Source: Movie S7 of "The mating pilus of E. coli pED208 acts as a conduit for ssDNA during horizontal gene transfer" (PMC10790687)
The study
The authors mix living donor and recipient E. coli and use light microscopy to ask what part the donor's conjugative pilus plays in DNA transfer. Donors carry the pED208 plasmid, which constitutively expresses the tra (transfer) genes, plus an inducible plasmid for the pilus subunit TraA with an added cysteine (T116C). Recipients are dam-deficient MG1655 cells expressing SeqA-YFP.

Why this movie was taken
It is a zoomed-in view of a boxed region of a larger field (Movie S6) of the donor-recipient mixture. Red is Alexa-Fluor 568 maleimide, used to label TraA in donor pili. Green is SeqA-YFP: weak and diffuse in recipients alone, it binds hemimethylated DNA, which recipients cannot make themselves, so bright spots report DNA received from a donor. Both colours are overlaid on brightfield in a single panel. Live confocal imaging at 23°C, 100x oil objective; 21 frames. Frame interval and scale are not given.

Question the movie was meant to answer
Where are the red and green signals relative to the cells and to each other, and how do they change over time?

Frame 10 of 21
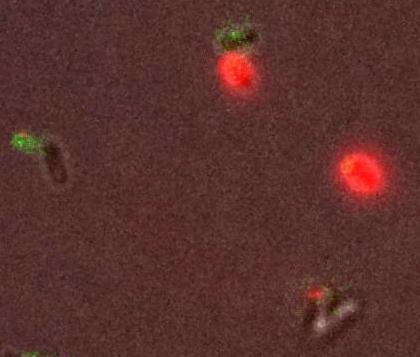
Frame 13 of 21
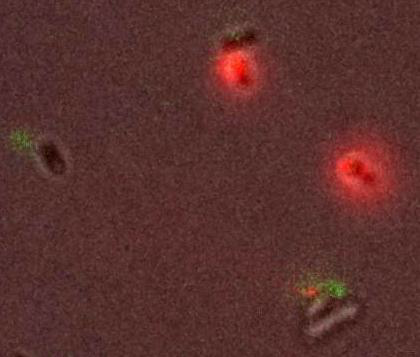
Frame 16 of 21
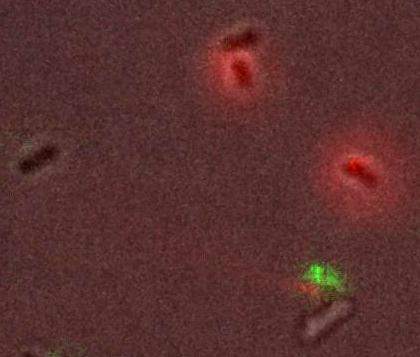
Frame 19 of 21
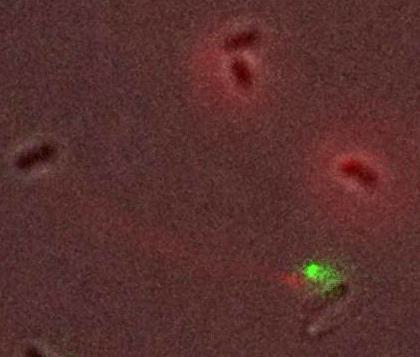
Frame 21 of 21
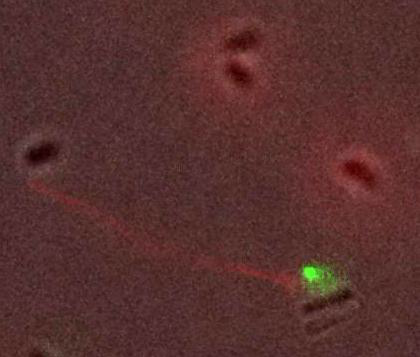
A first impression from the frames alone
A recipient with a SeqA focus sits at the end of a very long pilus, with no labelled donor touching it. Frames: a faint maleimide line becomes a continuous, gently curved filament by frame 21. It joins the edge of the SeqA-YFP patch and runs six or seven cell lengths, ending about half a cell length short of the unlabelled rod. The compact SeqA focus lies on the pilus-facing side, and no labelled body touches the recipient. Known: a SeqA focus in a Dam-deficient recipient reports hemimethylated, donor-derived DNA. Inference: this arrangement is expected if DNA can pass through an extended pilus before the cells are drawn together. It would equally follow earlier close contact with a donor that has left, or a detached pilus lying against a recipient that was already positive.

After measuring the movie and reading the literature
Long pilus beside a SeqA-positive cell, donor unidentified
In one event, a long labelled conjugation pilus runs up to a bacterium that glows as if it had received DNA, but the paper already reports this scene, the 21 frames are mainly a sweep of focus, and neither the donor cell nor the order of events can be established.

Three tests would be needed to show that DNA passed through this pilus: a focus absent before and present after contact in one focal plane, an identified donor, and transfer-dead donors. None can be run on these movies.

Conjugating E. coli extend pili many cell lengths, and it is disputed whether DNA travels along an extended pilus or only after cells are drawn together. The first reader noticed a recipient with a SeqA focus at the end of a very long labelled pilus with no labelled donor touching it.

The arrangement is real, as one event. In frame 21 a red filament of 286 px, about eight rod lengths, is above background in 8 of 8 segments and reaches the edge of the green patch. The focus sits on the pilus-facing side in 6 of 6 frames. No red donor body is visible there, although my red index is biased low under bright green. The far end stops 20 px, 0.6 rod, short of a dark rod. In S6 the filament ends inside the box. There is no independent repeat.

The apparent history is unreliable. Brightfield darkens progressively across 2 of 2 large fields, and 2 of 2 stationary donors in this movie pass from compact discs to halos. The frames are mainly a focus sweep, with some true cell movement. The filament is narrowest in frame 21, though the narrowing is not steady (18, 18, 16, 19, 16, 12 px). Nothing shows that contact preceded the focus.

The far rod is also uncertain as an unlabelled donor. A YFP cell is sharp beside it in frames 4-10, and no dark body appears in that footprint in frames 10-15, whereas one control footprint darkens. I infer, at about 55%, that rod and YFP cell are the same cell, displaced between channels. Against this, they overlap by 31% at most and lie about 28 px apart in frame 9, and 23 of 28 YFP cells in S6 match a dark body within 4 px. Two touching cells remain possible. Separately, two rods without red lie beside the positive patch; if donors may be unlabelled, wall contact cannot be excluded.

The source paper already reports the event. The S6 legend says that in frame 21 the donor body is unlabelled, only the pilus is, and the recipient has a green punctum; the text uses it for transfer through the pilus. Fig 2A gives a second example.

Verdict: arrangement seen; timing, donor identity and DNA route untested; not new. Time-stamped volumes with a donor body marker and transfer-dead donors would decide.

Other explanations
These overlap and do not sum to 1.
1. DNA passed through the extended pilus from a distant unlabelled donor (paper's reading), about 12%. For: pilus end and focus adjoin, 1 of 1; no red body seen. Against: tip stops 20 px short of the rod; a YFP cell lies at that rod; no before/after. The paper's traA deletion abolishes puncta, but would also abolish ordinary pilus-dependent mating (inference).
2. Earlier wall contact with a donor that left, about 30%. For: labelled donors touch SeqA-positive cells in this movie (top pair) and in S3. Against: no such contact recorded for this cell.
3. Present contact with an unlabelled donor among the two adjacent rods, about 15%. For: if donors can lack red, as the legend says, absence of red cannot exclude contact. Against: rod identity unknown; the patch is offset from both rods, perhaps by channel lag.
4. Shed pilus on an already positive recipient, about 30%. For: no labelled body seen at either end. Against: detachment not observed.
5. Display or compression artefact, under 2%. Against: present in S6 and S7, in several frames.
6. Labelled donor beyond the last plane, about 10%. For: filament is still sharpening at the last frame. Against: no halo visible near either end, while other donors' halos persist over 10 frames; the red index at the patch is biased low.

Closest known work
Nearest: PMC10790687 (opened; the source). Same event, same frame, same interpretation. What differs is only my caution about focus, order and donor identity; no new biological finding is left.
PMC7690428 (opened at passages): review stating that few reports support transfer between separated cells and that clear visualization of DNA transfer through a pilus was awaited; no comparable image in those passages.
PMC9849209 (opened at passages): live F-plasmid transfer, described as contact-dependent; different reporters.
Babic et al. (SeqA-YFP, up to 12 um): known only as cited in the source paper, not opened.
PMC10076315: abstract opening only, F-pilus robustness.

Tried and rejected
- Filament as compression noise: rejected.
- Filament growing in time: not supported; field-wide defocus explains most of the change, though width is not monotonic.
- Hidden defocused labelled donor: no halo seen, with the window offset and green-subtraction bias stated above.
- Filament continuing to a labelled donor outside the crop: in S6 it ends inside the box.
- Constant optical shift behind the green/brightfield mismatch: rejected; 20 of 28 YFP cells in S6 have offsets of 0-1 px.
- Automated red-spot focus histogram in S1 (1251 'spots') was swamped by noise and is not used; the S6 one (68 red spots, median frame 6; 34 green, median frame 10) has wide spread and end-frame peaks, so it is not relied on.
- A check returned nothing; rerun as 25-26. Movie S5 could not be opened.

